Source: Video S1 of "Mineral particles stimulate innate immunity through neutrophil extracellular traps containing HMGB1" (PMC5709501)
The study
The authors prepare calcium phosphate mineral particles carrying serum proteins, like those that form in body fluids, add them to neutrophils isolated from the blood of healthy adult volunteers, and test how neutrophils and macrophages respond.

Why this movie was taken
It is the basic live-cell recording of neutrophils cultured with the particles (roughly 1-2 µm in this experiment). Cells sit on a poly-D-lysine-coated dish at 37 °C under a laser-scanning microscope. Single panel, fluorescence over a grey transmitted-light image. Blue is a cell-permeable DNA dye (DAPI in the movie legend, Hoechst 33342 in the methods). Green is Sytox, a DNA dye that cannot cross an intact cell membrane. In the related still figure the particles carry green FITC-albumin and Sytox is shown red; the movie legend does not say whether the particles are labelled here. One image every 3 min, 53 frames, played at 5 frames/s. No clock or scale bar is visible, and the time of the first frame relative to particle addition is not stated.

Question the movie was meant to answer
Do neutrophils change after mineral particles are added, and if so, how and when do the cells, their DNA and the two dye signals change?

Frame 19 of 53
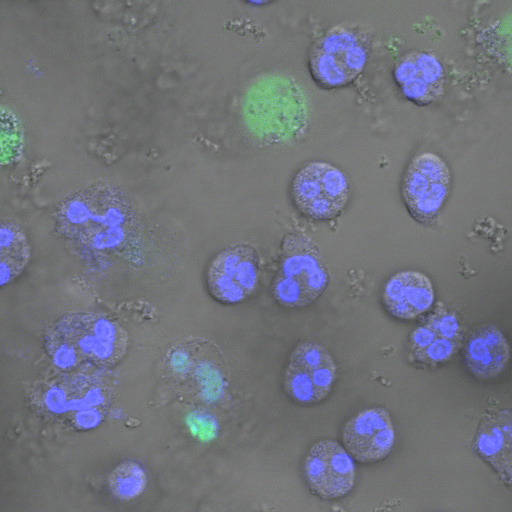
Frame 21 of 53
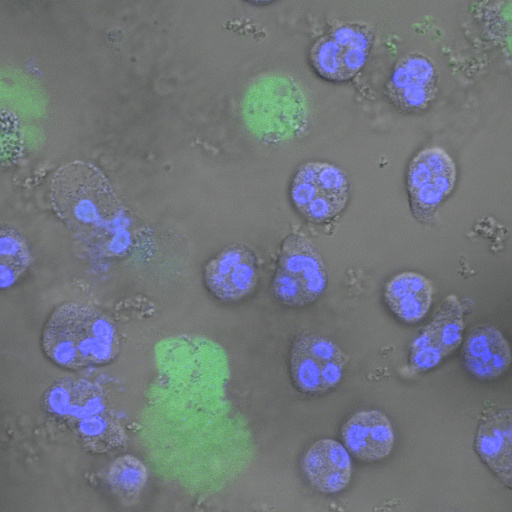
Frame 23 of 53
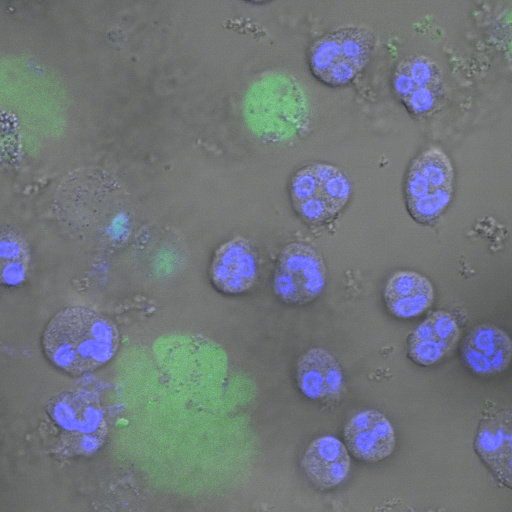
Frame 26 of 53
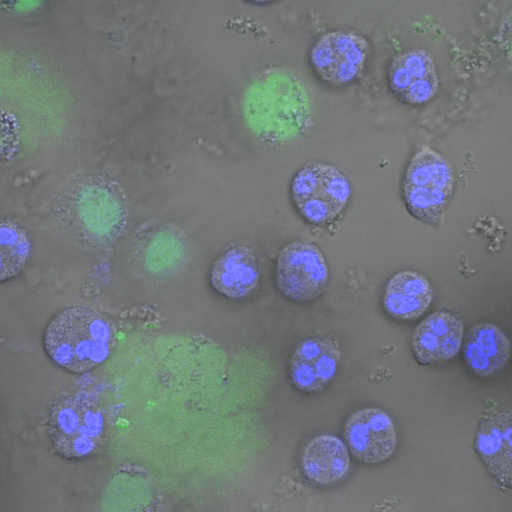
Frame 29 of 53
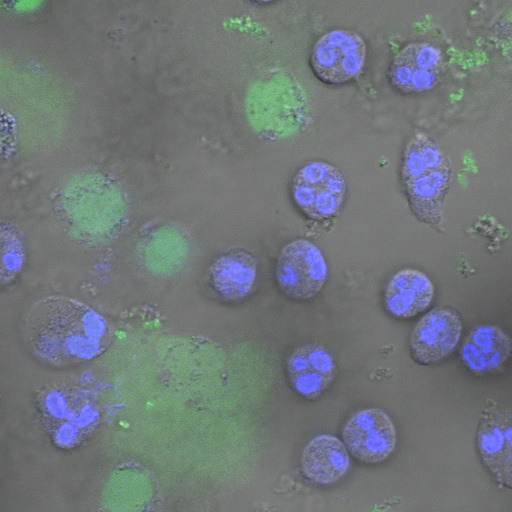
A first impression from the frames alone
Swollen chromatin stays divided into sectors by granule-lined seams, as if nuclear lobes do not mix after decondensing. In several bodies already filled with Sytox, dark lines or clefts cut the signal into sectors. The cell below centre goes from separate hazy lobes (42) to a divided disc (44-45). The lower-left partner keeps a seam lined with dark granules almost unchanged from 44 to 53. The notes describe lobes merging into a single mass. The frames suggest instead that DNA from each lobe can swell as its own gel domain until domains press together, trapping granules or membrane between them. Seen: seams and their persistence. Inference: each sector is one former lobe, kept apart by envelope or lamina remnants or by poor mixing of entangled chromatin.

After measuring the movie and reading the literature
Swelling nuclear lobes trap granules in dying neutrophils
In 5 of 13 dying human neutrophils viewed closely in one movie, the DNA of the nuclear lobes swelled into neighbouring blobs that partly joined, with granule-rich gaps left between them.

Human neutrophils have a nucleus of several lobes. When such a cell dies on mineral particles and its DNA unfolds, do the lobes blend or stay apart? The deciding tests, histones marked in one lobe, a lamin or membrane marker, and depth sections, cannot be run on this movie. What follows is therefore about appearance; cause is untested.

The seams are there, in 5 of 13 dying cells viewed closely (the rest). In the cell below centre, three Sytox spots at frame 42 become a joined disc one frame later, divided by a branching line of dark granules. The lower-left cell shows three swollen lobes pressed together at frames 41-42, then one body with granular notches. Three separate lobes could be followed into the seamed body in 3 of the 5. In the four cells measured, low Sytox goes with granular texture (r -0.46 to -0.73). Low area by itself is weak evidence: a seamless body had 0.4-0.9% from frame 40 but 8.0% at frame 30, against 2.1-4.4% in the lower-left cell.

'Lobes do not mix' goes too far. Of nine lobe borders measured in three cells, five end less than half open and one never closes. Whether the joined parts contain mixed DNA is unknown.

Squeezed granule-rich cytoplasm is the best explanation, but not every measurement agrees. Open stretches of border in the lower-left cell were no more granular than closed ones, and one border in the upper-right cell stayed fully open, so remnants of nuclear envelope remain possible. When the cell below centre bursts, DNA spreads and fades while granules remain, but this was measured in one cell and the correlation is modest (raw r 0.61 falling to 0.35, background at most 0.15). The lower-left seam holds about 0.6 of core Sytox, so it may be shallow or overlaid. One lobe of one cell stained about twice as brightly as its neighbours.

The source paper discusses decondensation and release; I found no mention of seams. Its Fig S1 pictures notched Sytox bodies. The other movie cannot test this.

The main idea is known. Neubert and colleagues reported that the lobed shape stays recognisable while chromatin swells, with lamin tearing and lobules merging. Another study reports segments fusing at swelling onset, with some enlarged segmented nuclei remaining. What is left as new is a different trigger and granule-marked borders in five cells of one movie, a modest extension.

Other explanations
1. Envelope or lamina remnants wall lobes off (about 0.15). For: sharp straight LL seam; TR border that stays open (1.00 to 1.00); one TL lobe twice as bright as the others at f19 (116 vs 50-51; 1 cell); border texture in LL does not explain which parts stay open. Against: other borders close. No marker, so not excluded.
2. Chromatin domains fail to mix without a barrier (about 0.1 as cause of the visible seams). Two touching domains with no material between need not show a dip. Mixing across closed borders is untested.
3. Folds, focus or granules above the body (about 0.1). For: LL seam keeps 0.45-0.63 of core Sytox and brightens with it. Against: BC seams descend from gaps between separate lobes and dips reach 0.27-0.29.
4. Repeated frames or saturation: no near-duplicates; LL green excess is at most about 66. Not supported.

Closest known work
PMC6138659 (Neubert 2018, opened): nearest. PMA-treated human neutrophils: lamin B1 first surrounds single lobules and tears as swelling begins; 'the original shape of the nucleus remains recognizable', lobulated structure maintained (self-similarity) = isomorphic swelling; lobules also merge over time. Same: lobed shape kept during swelling. Left as new: mineral-particle trigger and granule-lined borders, not named in the passages read.
PMC10418979 (opened): A23187/PMA, segments fuse as swelling begins; enlarged segmented nuclei remain in 6-23%. Seams not followed in the passages read.
PMC9813678 (opened): histone H1 'interfaces' appear during NETosis, then even distribution; relation to lobes not stated.
PMC5670218 (opened): crystals cause neutrophil necrosis with loss of segmentation by EM.
PMC5996068 (opened): decondensed nuclei before DNA release; no seams in passages read.
PMC7132277: tried, not available.

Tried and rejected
First seamless-body controls used misplaced seeds (CTRL rows) and were discarded; redone in a check, so the border measure itself has no valid seamless control. Low-area fraction alone was rejected as a seam test (seamless body 8.0% at f30; top dead body 10-19%). Registered grey correlations were rejected because empty background reaches 0.44. LL registration at f41-42 failed (large shifts). Upper-left body not used. Sector count against true lobe number rejected: one optical plane, lobes go out of focus.

